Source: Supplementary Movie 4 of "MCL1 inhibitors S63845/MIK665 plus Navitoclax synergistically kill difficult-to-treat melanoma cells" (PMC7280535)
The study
The authors test drugs called BH3 mimetics, which inhibit the pro-survival proteins MCL1 (S63845) and BCLXL (A-1331852, or ABT-263, which also inhibits BCL2 and BCLW), alone and in pairs, on human melanoma cell lines, many of them derived from patients. They measure cell viability, apoptosis and proliferation.

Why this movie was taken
It is the vehicle control (DMSO, no drug) for MB4667, a line from a melanoma patient who had relapsed from immunotherapy or targeted therapy (the main text does not say which). Companion movies show the same line with drug pairs. Cells were seeded in a 96-well plate 24 h before treatment and imaged in an IncuCyte S3. Single panel: phase contrast in grey, overlaid with green fluorescence from a reagent that reports active caspase 3/7, used as a readout of apoptosis. Confluency was used as the readout of proliferation. One image every 4 h; the printed clock runs from 0 to 48 h. Field 1.41 x 1.08 mm, scale bar 400 µm.

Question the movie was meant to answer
In vehicle alone, how do the area covered by cells and the green caspase 3/7 signal behave over 48 h?

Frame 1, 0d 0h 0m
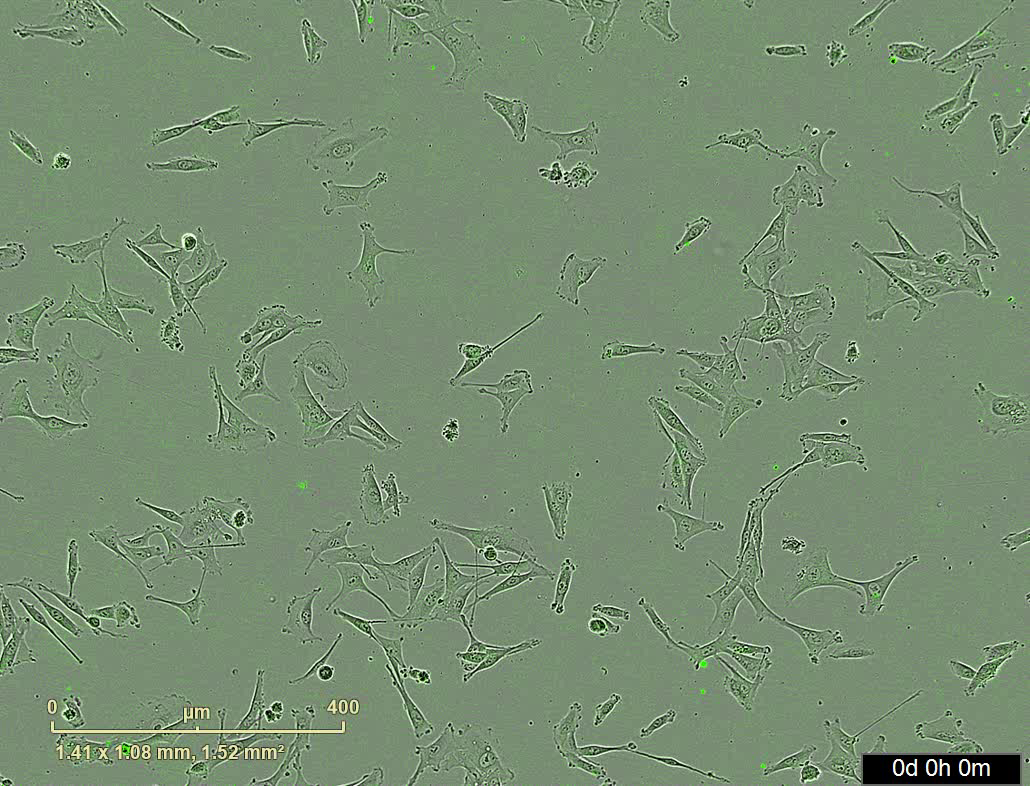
These are patient-derived MB4667 melanoma cells, which survive as long as MCL1, BCLXL and their relatives restrain BAX and BAK at the mitochondria. In other cells, loss of that restraint lets BAX and BAK permeabilise the outer membrane. Cytochrome c escapes, caspase 9 is activated, and caspases 3 and 7 then dismantle the cell, which is the step the reporter detects. BH3 mimetics attack this restraint. Here the cells get only DMSO, so the movie asks how fast they multiply and how often they die unprovoked.

A day after seeding, the population is attached, spread and sparse. Cells cover perhaps a fifth of the surface, singly or in loose chains and clusters, with wide open ground to grow into. Most are spindle-shaped or polygonal with drawn-out processes, which indicates working adhesions and an organised cytoskeleton; the mix of shapes probably reflects differences in polarity and motility.

Caspase 3/7 signal is confined to scattered small spots, some on cells and some on bare substrate, where they are probably debris. A few cells are compact and rough-surfaced, mostly without strong signal; these could be dying, poorly attached or, where smooth and round, preparing to divide. Baseline apoptosis therefore looks low, but one frame cannot give a rate.

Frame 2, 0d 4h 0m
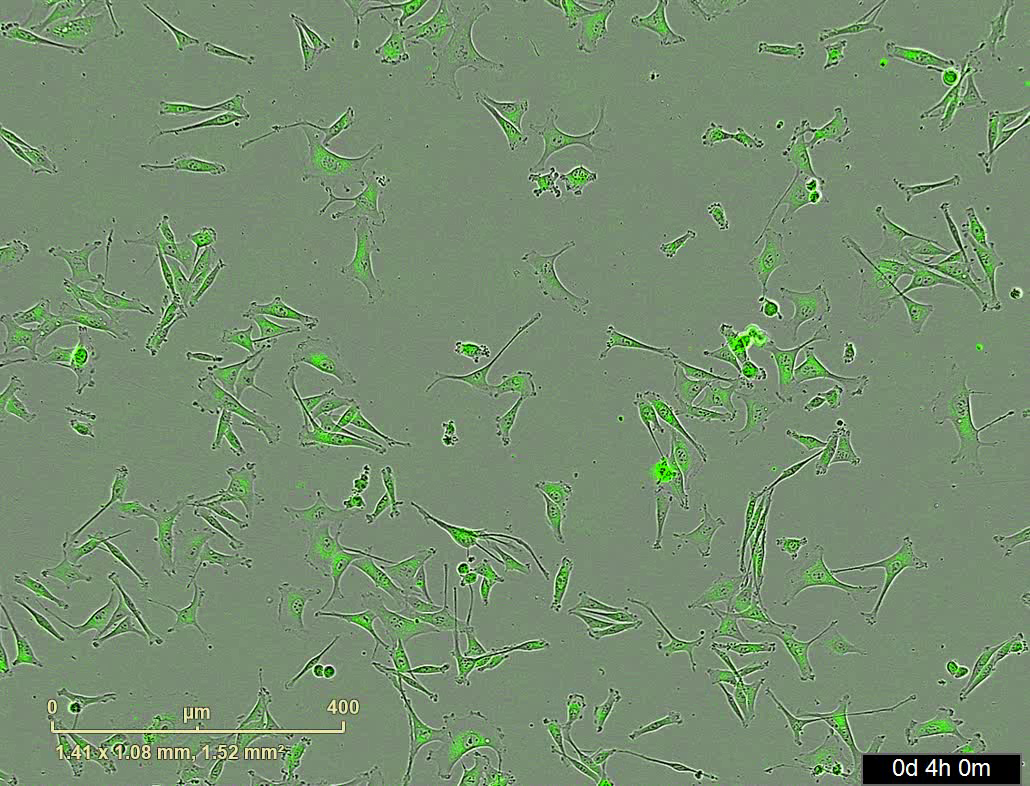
Nearly every melanoma cell now carries a weak, diffuse caspase 3/7 reporter signal, yet the population is not dying. The faintly labelled cells remain flat and spread, with long processes and clear nucleoli, whereas executioner caspases at full activity would be expected to make them shrink, bleb and detach. More likely the reagent has entered the cells since the first image and gives a cytoplasmic background, though low-level cleavage cannot be excluded. Intensity together with shape is therefore the better guide to apoptosis.

By that standard, only a few cells look apoptotic. A small cluster in the right-centre colony contains intensely labelled, rounded and blebbed bodies, and a granular bright body sits among spindle cells nearby; these could have died in place or settled from the medium.

Survivors have changed shape and shifted position, showing active motility. Below the central colony, one round cell has become two touching round cells, probably daughters of a division. Covered area has risen only slightly, if at all.

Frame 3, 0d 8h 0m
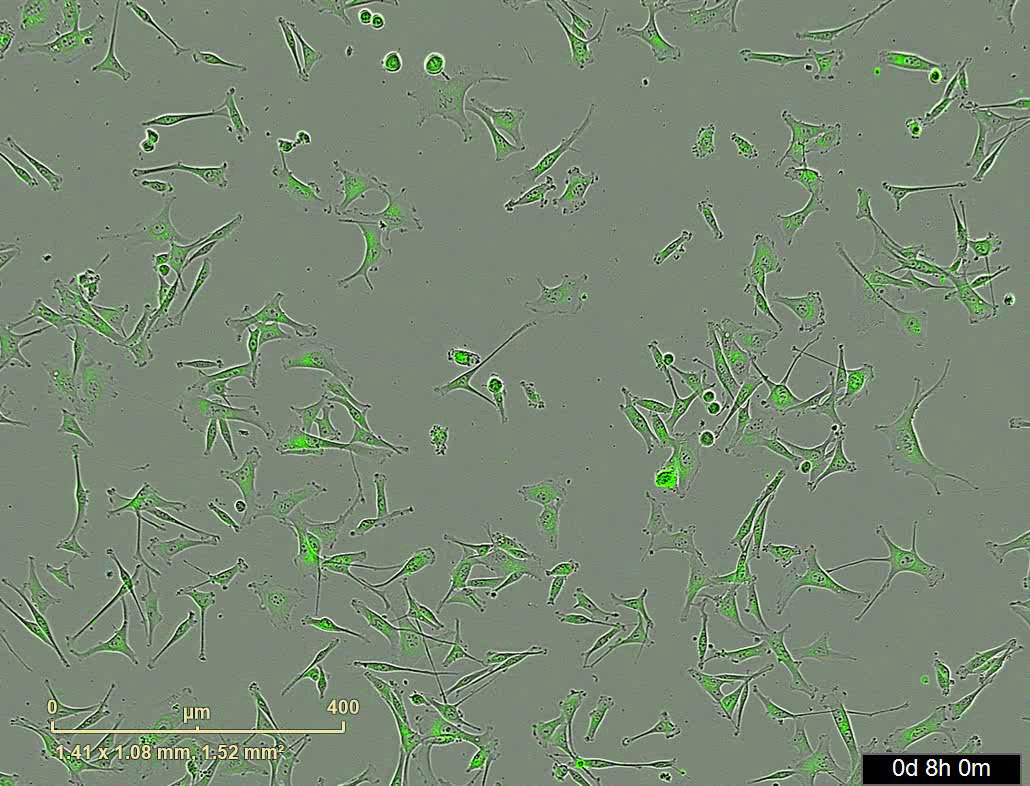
Division is now easier to see than death. Several melanoma cells have rounded up, including touching pairs along the upper edge and in the right-centre colony. Their smooth, bright-rimmed outlines and signal well below that of the apoptotic body suggest mitosis or recent cytokinesis, when cells loosen their adhesions and stiffen their cortex; a few of the smaller ones could instead be poorly attached or dying. The paired round cells seen below the central colony at 4 h are gone, and small elongated cells lie there now, consistent with daughters re-spreading.

Strong caspase 3/7 signal has not spread. The blebbed cluster in the right-centre colony has vanished, probably detached and drifted off, so a count of bright objects can underestimate cumulative death. The other body persists, more compact, beside a healthy spread cell. The diffuse signal in motile cells has begun to fade, by roughly 15%, and the signal from bare ground has dropped further, which fits reagent background better than progressive apoptosis. Covered area has barely changed, partly because rounded cells occupy less substrate.

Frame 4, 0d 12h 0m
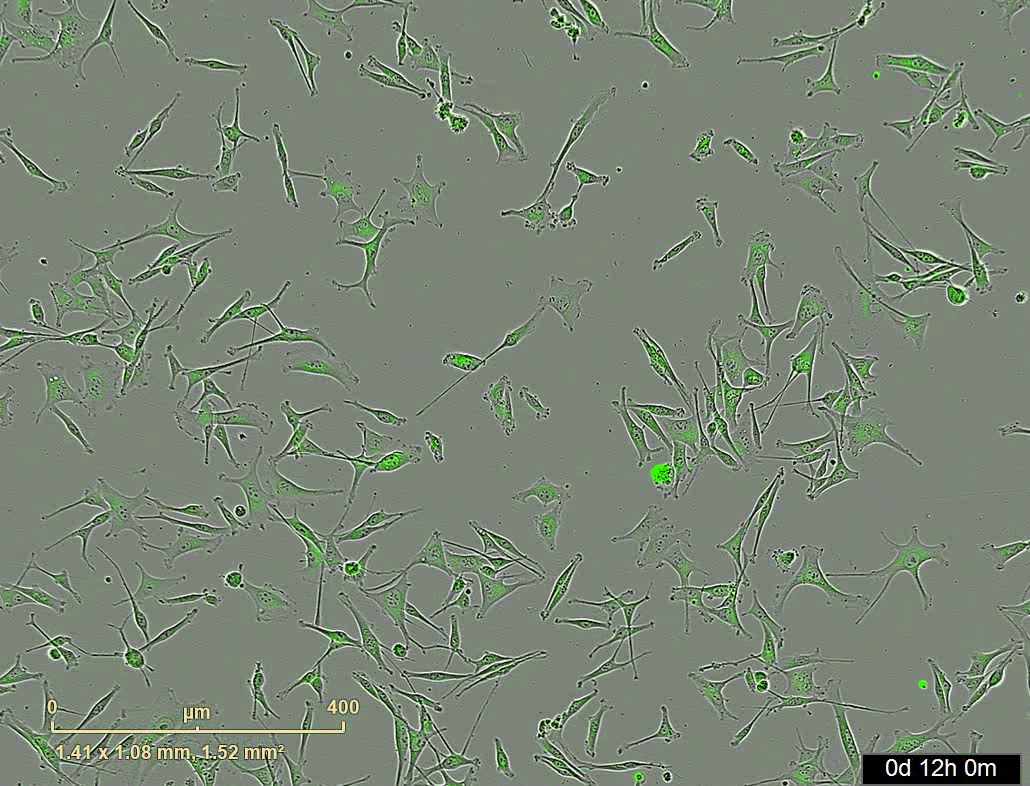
The melanoma cells are completing divisions, and their progeny are taking up ground. The smooth round cells in the right-centre colony and along the upper edge are gone, and extra slender, spread cells lie in those places. This supports reading most of them as mitotic, although 4 h gaps prevent tracing each daughter. A new pair of touching round cells in the lower-right group is probably a division just finishing. The large multipolar cell beside the right-centre colony has moved in to join it, and covered area has edged up to about a quarter of the surface.

Some cells are probably dying alongside this growth. Clumps of blebbed bodies have appeared near the upper edge, one of them close to where two of the round cells had been, so not every rounded cell need have divided. A small spread cell at lower right has shrunk and roughened with little signal, so it may be early in death or merely retracting. The strongly caspase 3/7-positive body remains bright and granular. Diffuse signal in spread cells has faded to about two-thirds of its 4 h level, further favouring background over advancing apoptosis.

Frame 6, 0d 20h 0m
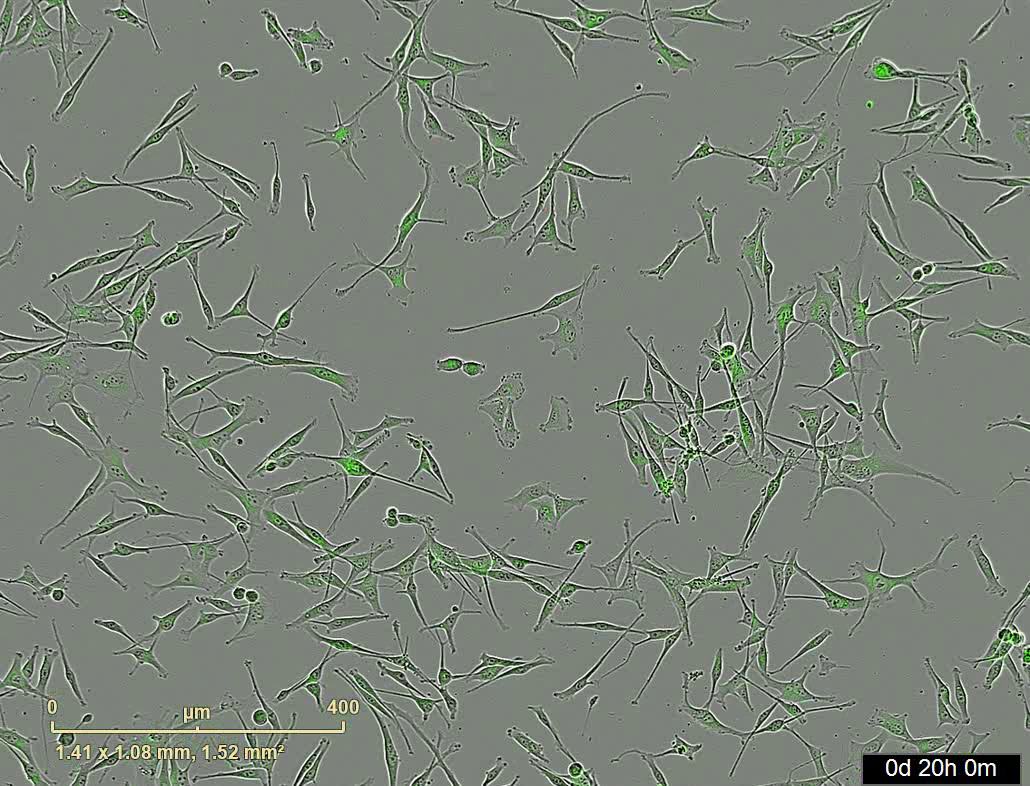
The melanoma cells are still multiplying faster than they are visibly lost. One compact cell left of the right-centre colony is now two rounded cells side by side, good evidence of division. Its signal was moderately concentrated beforehand, so rounding and greater thickness can brighten the reporter without death. Other touching round pairs, at lower left and near the right edge, are probably also mitotic. Spread, overlapping spindle cells now occupy more ground, so covered area has clearly risen, to nearly 30% of the surface, although open space still limits crowding.

The strongly caspase 3/7-positive body lasted at least to 16 h and has since gone, leaving a weaker granular patch on or beside a spindle cell. It probably broke up or detached, so its lost signal is not recovery. Small beaded fragments within the colony suggest that sporadic death continues. A cell at upper right is swollen at one end and strongly labelled, but it still holds a long process, and a strongly labelled spread cell has occupied that spot since 4 h, so its signal does not yet amount to death. In most spread cells the diffuse signal has faded to well under half its 4 h level. The rough, shrunken cell at lower right has been replaced by a spread one, so temporary retraction now seems likelier than death.

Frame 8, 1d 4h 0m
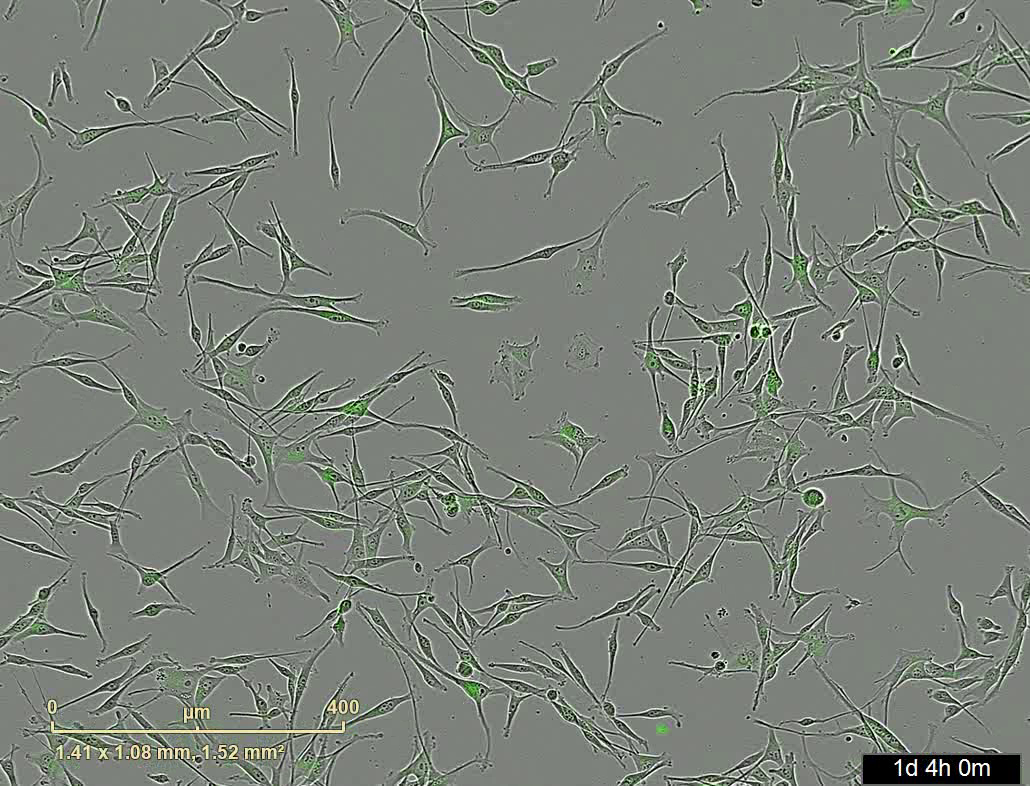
The melanoma cells keep cycling, and one division can now be followed to completion: by 24 h the rounded pair left of the right-centre colony had become two slender cells lying side by side, and they are still there at 28 h. Four rounded cells seen beside that colony at 24 h are gone by 28 h, with spread cells in their place, probably because daughters re-adhered. The colony now holds a new touching round pair, and the large smooth sphere below it, nearly 30 µm across, is probably a cell entering mitosis. Covered area has risen modestly, and spindle cells overlap more in the lower half, although much ground is still open.

Death stays sporadic. Small granular clumps at lower right are probably apoptotic debris, and a strongly caspase 3/7-positive spot on bare substrate at 24 h has faded. Diffuse signal in spread cells has fallen to about a quarter of its 4 h level, which again argues against progressive caspase activation. The imaged field shifted between 20 and 24 h, so that common displacement is not migration. It carried the bright upper-right cell to the edge of view, where it looks flattened and dimmer rather than fragmented, and only part of it is visible at 28 h.

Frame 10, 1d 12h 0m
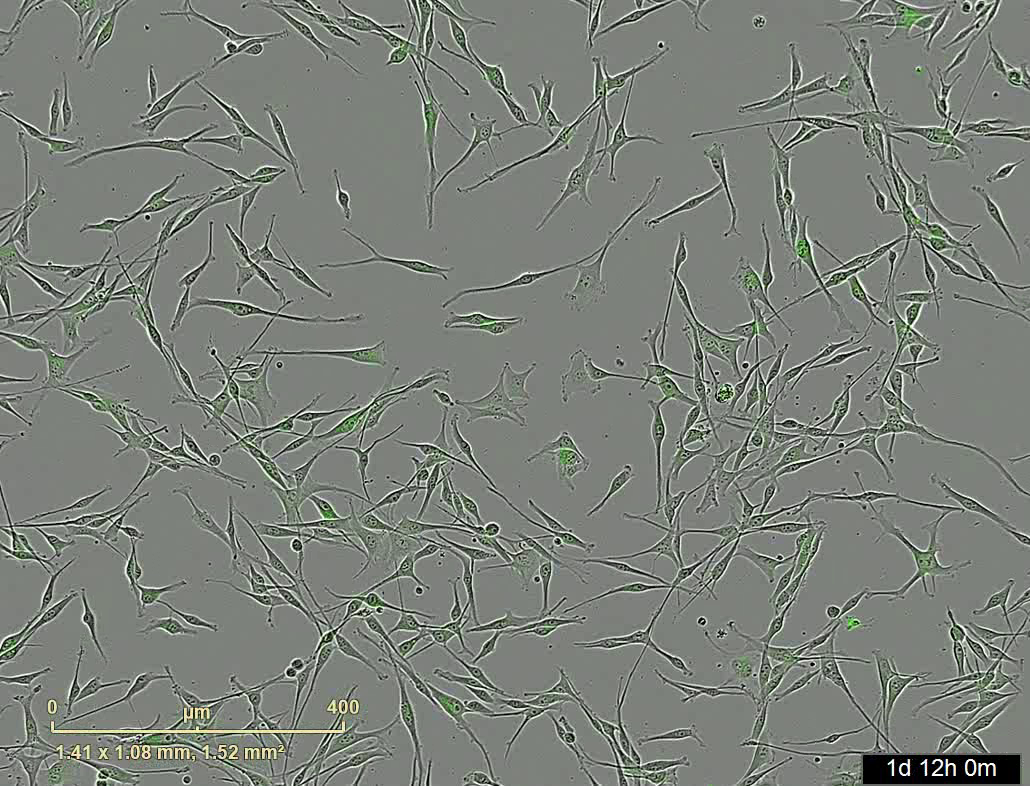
The melanoma cells went through another wave of division, and the progeny are now spreading. By 32 h several smooth, round pairs had appeared near the upper right corner, and another lay below the right-centre colony. By 36 h most of these pairs are gone and slender, spread cells crowd the same areas, as expected if daughters rebuild adhesions after cytokinesis. The large sphere below the colony was gone by 32 h. The nearby pair is an uncertain match: its two cells are each only about half the sphere's diameter, so together they hold perhaps a third of its volume, and they lie some 50 µm or more away. The sphere could instead have divided and re-spread within the 4 h gap, flattened without dividing, or detached. Covered area has risen further, to about a third of the surface, most clearly in the right-centre colony, while open ground remains elsewhere.

Death continues at the margins of this growth. Two lobed, labelled clusters appeared in the right-centre colony at 32 h; at 36 h one granular, caspase 3/7-positive body is there, probably apoptotic, though its origin cannot be traced. Some lobed clusters may therefore be dying cells rather than mitoses. A bright irregular fragment at lower right and granular clumps on bare substrate are probably debris. Signal in most spread cells remains weak and diffuse; at the upper right edge one flat cell, probably the one that was swollen at 20 h, stays brighter than its neighbours without fragmenting.

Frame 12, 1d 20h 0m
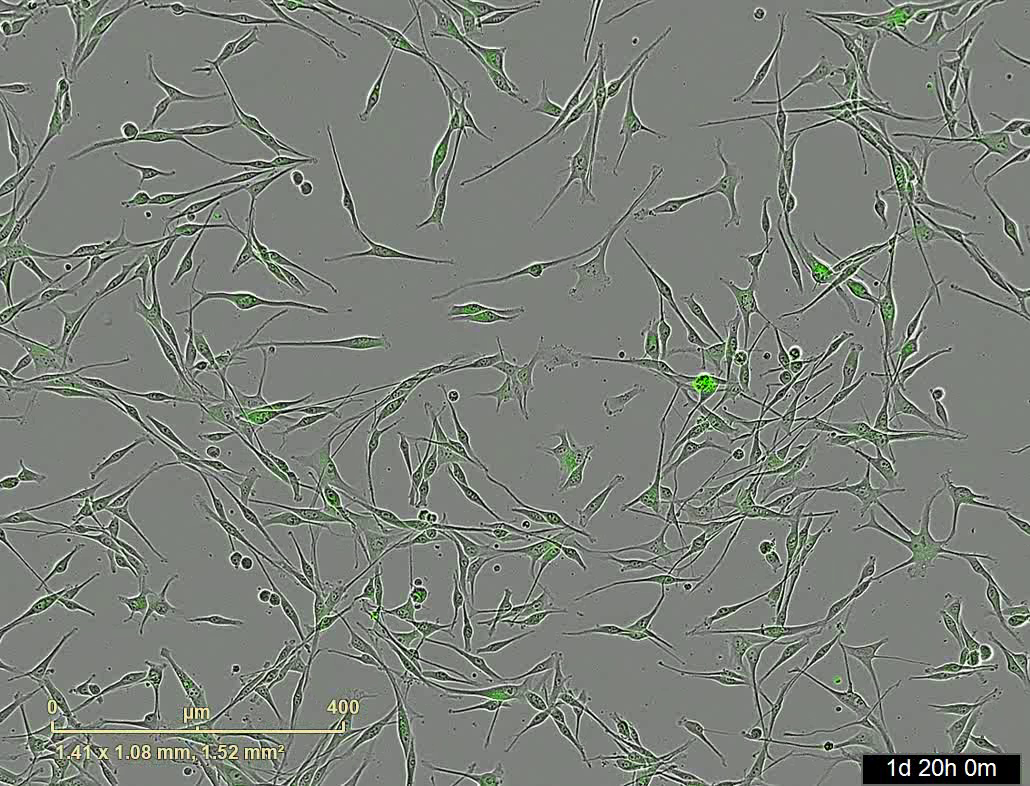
The melanoma cells keep dividing while a few reach strong executioner caspase signal. In the lower-left group a touching round pair at 40 h is gone by 44 h, and slender, spread cells lie where it was, probably its daughters. A single round cell beside it has also gone, but the two short cells now near that spot were already there at 40 h, so its fate is unknown. Fresh smooth round cells and touching pairs beside the left-hand chains, near the upper-left group and at lower left suggest more mitoses. Covered area rises only modestly, partly because rounded cells give up substrate.

One death may now be unfolding in place. Above the right-centre colony, a long spindle cell with concentrated signal at 36 h shortens and swells by 40 h, then becomes compact, granular and brighter. Contraction with rising caspase 3/7 signal fits apoptosis better than background. Within the colony, the granular body seen at 36 h, or a neighbour, becomes intensely labelled between 40 and 44 h, strengthening the apoptotic reading. Adjacent cells stay spread and weakly labelled, so these look like isolated failures of survival control; the trigger is unknown.

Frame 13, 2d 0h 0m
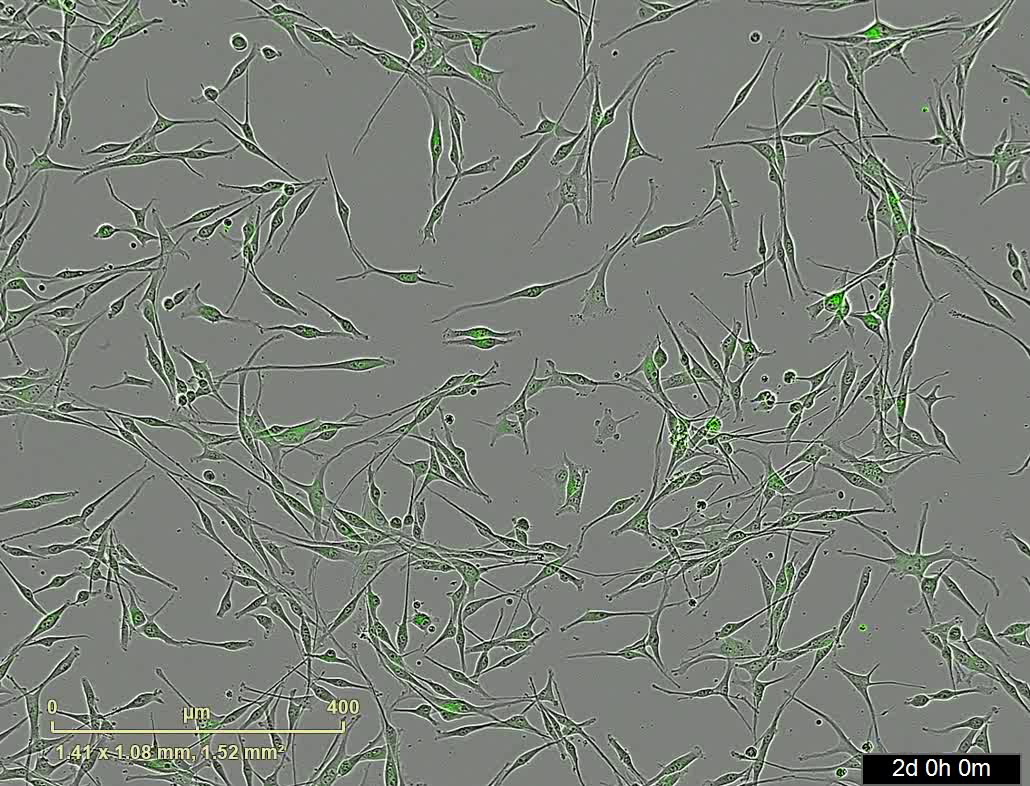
The melanoma cells end the 48 h still proliferating, with apoptosis scattered and never spreading through the population. The round cells and touching pairs beside the left-hand chains and near the upper-left group are gone, with slender, spread cells in those areas, probably re-adhered daughters. New smooth round cells at upper left may be entering mitosis. Covered area is up only slightly since 44 h but, at nearly 40% of the surface, is roughly double the starting value, and open ground remains, so crowding has not halted growth.

In the right-centre colony, the intensely caspase 3/7-positive body has given way to a smaller bright body beside clustered granular ones, consistent with apoptotic fragmentation, though their lineage is uncertain. A weakly labelled lobed cluster nearby could be dying or dividing. The compact cell above the colony stays bright but has not broken up, and flat processes surround it, so its death is less certain than I suggested. The brightest object in view is a cell at upper right that still has long processes, so strong signal alone does not establish death. Diffuse signal in spread cells has edged up but is only about a third of its 4 h level. Most neighbours remain spread and weakly labelled, as expected if survival proteins still restrain BAX and BAK without drug.

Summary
MB4667 melanoma cells survive while pro-survival proteins such as MCL1 and BCLXL restrain BAX and BAK. This is known from other work; the movie shows only the outcome: proliferation with sporadic death. At 0 h, attached cells cover roughly a fifth of the surface. By 4 h nearly all carry diffuse caspase 3/7 reporter signal yet remain spread and motile. That signal is highest at 4 h, falls to about a quarter by 28 h and stays low, so it is probably mostly background. Round cells and touching pairs recur from 4 h onward, and slender, spread cells often follow them. The clearest cases are a round cell below the central colony that is a pair at 4 h and two small elongated cells at 8 h, and a compact cell that is a rounded pair at 20 h and two adjacent slender cells by 24 h. Covered area climbs steadily, to about 24% by 12 h, 29% by 20 h and nearly 40% by 48 h, with open ground remaining. Meanwhile, isolated cells or bodies become intensely labelled and granular, notably at 4–16 h and 40–48 h; several then fade, fragment or disappear, without death spreading to their neighbours.

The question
In vehicle alone, the melanoma cells nearly double their covered area, from about 20% to 38%, rising throughout and with no plateau by 48 h. Strong caspase 3/7 signal stays confined to scattered cells and debris. Diffuse signal appears across the population by 4 h, fades to about two-thirds of that level by 12 h and a fifth by 40 h, and edges up to about a third at 48 h. The companion movies of the same line make the contrast: with either drug pair, most cells are rounded by 4 h, covered area falls from about 20% to 8–9%, and signal in the remaining cells stays high to 48 h. The qualitative answer is therefore clear. The quantitative one is partial: dead bodies detach, the field shifts once, area does not count cells, and each condition is one field.

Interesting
First, the cells become more slender. Many are broad and polygonal at 0 h; isolated cells are already markedly narrower by 12–16 h, and overlapping streams form by 36–48 h. Because the narrowing precedes crowding, contact guidance alone is unlikely to explain it; late recovery from seeding, increased motility or a phenotype switch could. I am fairly confident of the shape change, though low contrast at 0 h may exaggerate it, and not of its cause. Tracking at several densities, with staining for melanoma-state markers such as MITF and AXL, could separate these.

Second, cycling looks uneven. The daughters of the 20 h division remain side by side from 24 to 48 h without dividing, and a large multipolar cell at the right persists from 8 h without visible division. They may be slow-cycling or arrested; confidence is moderate for the pair and low for arrest. A FUCCI reporter, DNA content and shorter imaging intervals would test this.

Third, reporter signal coexists with survival. The diffuse signal fills whole cells and fades alongside the signal from bare ground, and vehicle-treated SKMEL28 cells show the same early rise and fall, so background is likelier than sublethal caspase activity, with fairly high confidence. In other cancer cells, one caspase 3 substrate that becomes fluorescent on cleavage labels the nuclei of dying cells (PMC6123436), but whether this reagent works the same way is not stated. Harder to dismiss is a cell near the upper right corner: a strongly labelled cell is there from 4 h, is swollen but tethered at 20 h, and still has long processes and bright signal at 48 h. If it is the same cell, which a passage at the edge of view leaves probable rather than certain, it may have trapped dye or lives with some caspase activity. A caspase inhibitor, a non-cleavable control dye and cleaved-caspase staining would distinguish them.

